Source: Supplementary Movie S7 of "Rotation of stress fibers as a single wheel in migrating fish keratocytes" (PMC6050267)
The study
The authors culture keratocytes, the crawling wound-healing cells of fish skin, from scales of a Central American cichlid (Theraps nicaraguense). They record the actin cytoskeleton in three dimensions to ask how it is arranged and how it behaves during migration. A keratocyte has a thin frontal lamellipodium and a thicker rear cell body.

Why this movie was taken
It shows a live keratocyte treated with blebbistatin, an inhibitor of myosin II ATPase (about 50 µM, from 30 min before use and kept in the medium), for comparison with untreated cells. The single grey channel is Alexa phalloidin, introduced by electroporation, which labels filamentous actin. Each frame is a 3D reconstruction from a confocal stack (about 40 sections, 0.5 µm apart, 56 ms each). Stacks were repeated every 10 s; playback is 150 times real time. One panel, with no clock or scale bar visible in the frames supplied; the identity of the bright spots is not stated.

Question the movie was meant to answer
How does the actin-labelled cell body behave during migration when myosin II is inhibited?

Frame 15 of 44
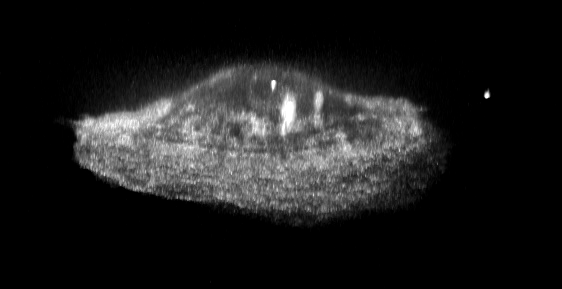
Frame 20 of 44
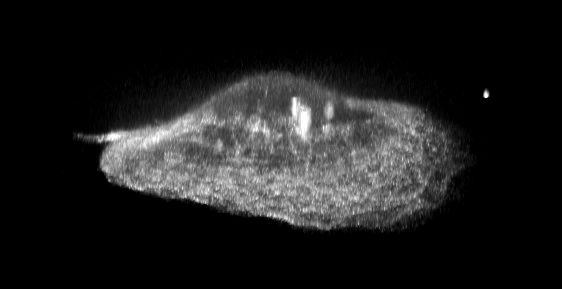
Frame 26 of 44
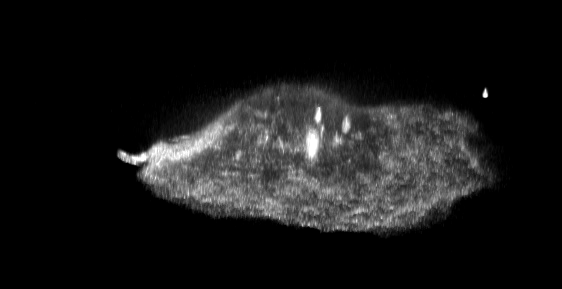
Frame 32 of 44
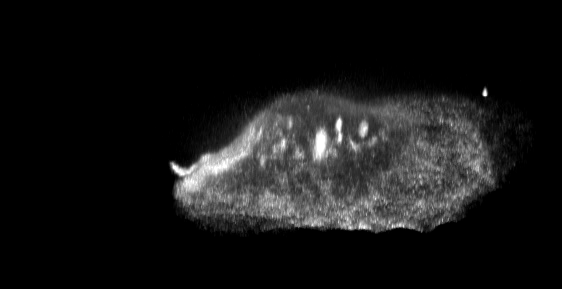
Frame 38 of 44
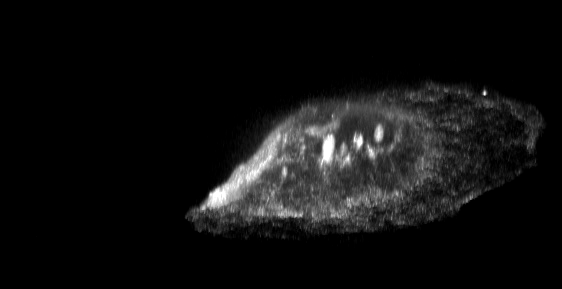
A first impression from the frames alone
The retraction fibre is reeled in at a steady pace, without a snap. Seen: the fibre's outer end is almost stationary around frames 18-21, then moves inward by a similar, large step in nearly every interval to about frame 32, faster than the wing tip. The fibre thickens, curls and merges into a clump. Known: free elastic recoil after an adhesion fails is usually fast at first and then decays, often within seconds. Inference: about 100 s of near-constant shortening fits poorly with the simple recoil proposed in the notes. It fits better with continuous peeling of adhesions, viscous drag, membrane-tension-driven reeling with actin folding or disassembly, or residual myosin II. The upward curl suggests that the end is free of the substrate for at least part of this time.

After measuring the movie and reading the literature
Trailing actin fibre mostly rides the retracting edge
In one myosin-inhibited fish skin cell, a single thin actin tail left behind the cell comes in at an even pace, mostly because the cell edge it hangs from is itself retracting; what pulls it, and whether the drug matters, is untested.

What would settle the mechanism could not be run: 3D tip tracking in the raw stacks, faster imaging, an adhesion marker, a myosin channel, and more treated cells. Everything below rests on one fibre in one cell in the only blebbistatin movie.

Keratocytes can leave thin actin fibres behind the rear edge where adhesions let go late. The first reader saw one such fibre's end hold still, then come in steadily, and took this as a sign against elastic recoil.

The steady pace is real. Over frames 22-32 the tip moves 7-11 px per 10 s interval and a straight line fits to about 1 px; a decay of 50 s or less in that window is ruled out.

But the pace belongs mostly to the cell edge. The edge moves 6.5 px per frame over the same frames, and edge or root motion makes up 73-82% of tip travel. The contour stays near 34-38 px over frames 22-25, is 24-29 at frames 26-30, and is mostly lost in frames 30-33. So the fibre is largely towed while it curls and is absorbed.

'Stationary, without a snap' also needs correcting. The tip holds in x, but at frames 20→21 it sweeps 14-18 px across the image, the largest step of frames 17-33, though at the highest threshold only just. The root drops too, and the oblique view cannot separate sideways motion from height. At frame 22 the fibre brightens while the cell mean does not. Part of the doubling in integrated signal is a larger segmented area; the mean rises by a third. Failure of the anchor at frames 19-22 is a plausible, unproven reading, and a fast recoil could hide there.

Some measurements go against towing. The gap between tip and edge closes near-linearly at 2.3 px per frame. The edge itself speeds up from 4.9 to 6.5 px per frame, so fibre and edge may be coupled. In untreated S2 the trailing tip matches its edge on average (6.1 v 5.8), but in uneven steps up to 18 px, so it does not reproduce the evenness. One S5 fibre tip, at 2 s intervals, advances with holds and surges. None of five other movies shows a freed, curling fibre, and none is treated, so no blebbistatin effect can be claimed.

The paper uses S7 only for absence of rotation; myosin IIA remains at the rear ends of treated cells, so residual myosin stays open. The nearest paper opened reports blebbistatin-insensitive actin retraction with buckling in pulled nanotubes. I judge this an ordinary retraction fibre, of low interest.

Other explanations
1) Progressive peeling of adhesions: about 20%; fits even tip speed; the upturned end by f25-30 argues against, but height is not measured. 2) Active myosin-II-independent shortening (actin turnover, membrane tension with folding): about 10%; the near-linear gap closure is for it, uneven contour loss against. 3) Residual myosin II: not excluded; fixed treated cells keep myosin IIA with F-actin at the rear ends, and S7 has no myosin channel. May overlap with any other. 4) Projection (fibre tilting in an oblique view): may explain part of the closure and the f19-21 sweep, not 88 px of x travel. 5) Single slow recoil over f22-32 with tau ≤50 s: rejected by fit. Probabilities are judgement.

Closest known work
Nearest opened: PMC13578904 (passages): actin in axonal membrane nanotubes retracts with helical buckling and its load-fail force cycles persist in blebbistatin. Same: thin actin process bending as it retracts with myosin II inhibited. Differs: pulled tubes held at both ends, neurons, velocity highest near the tip. Left as new: only the kinetics of one keratocyte retraction fibre. PMC3086868 (opened at passages): blebbistatin changes keratocyte area, aspect ratio and flow; no fibre kinetics in passages read. Not opened, listed only: PMC8960877, PMC12582641, PMC10881163. From memory, untested: Chen 1981 on fibroblast tails; the search did not return it.

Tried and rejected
Stage drift (off-cell spot <1 px over f18-22; later spot values contaminated by the cell, not used). Duplicate or spliced frames: none. Threshold: the dim tip at f14-19 shifts by up to 17 px with threshold; f21-32 agrees within a few px, except 7-9 px at f22 between thresholds 15 or 30 and 50. 2D steps of 25-59 px at f14-16 in a check are the tracker switching object, discarded. Slow exponential recoil over f22-32 rejected. Cell-wide flicker as cause of the f22 brightening rejected (cell mean 108.6→109.5, fibre mean 80→106); segmentation as part of it not rejected. S2 frames after 20 not fitted; the outline fails from about f23. No µm scale for S7, so speeds stay in pixels.

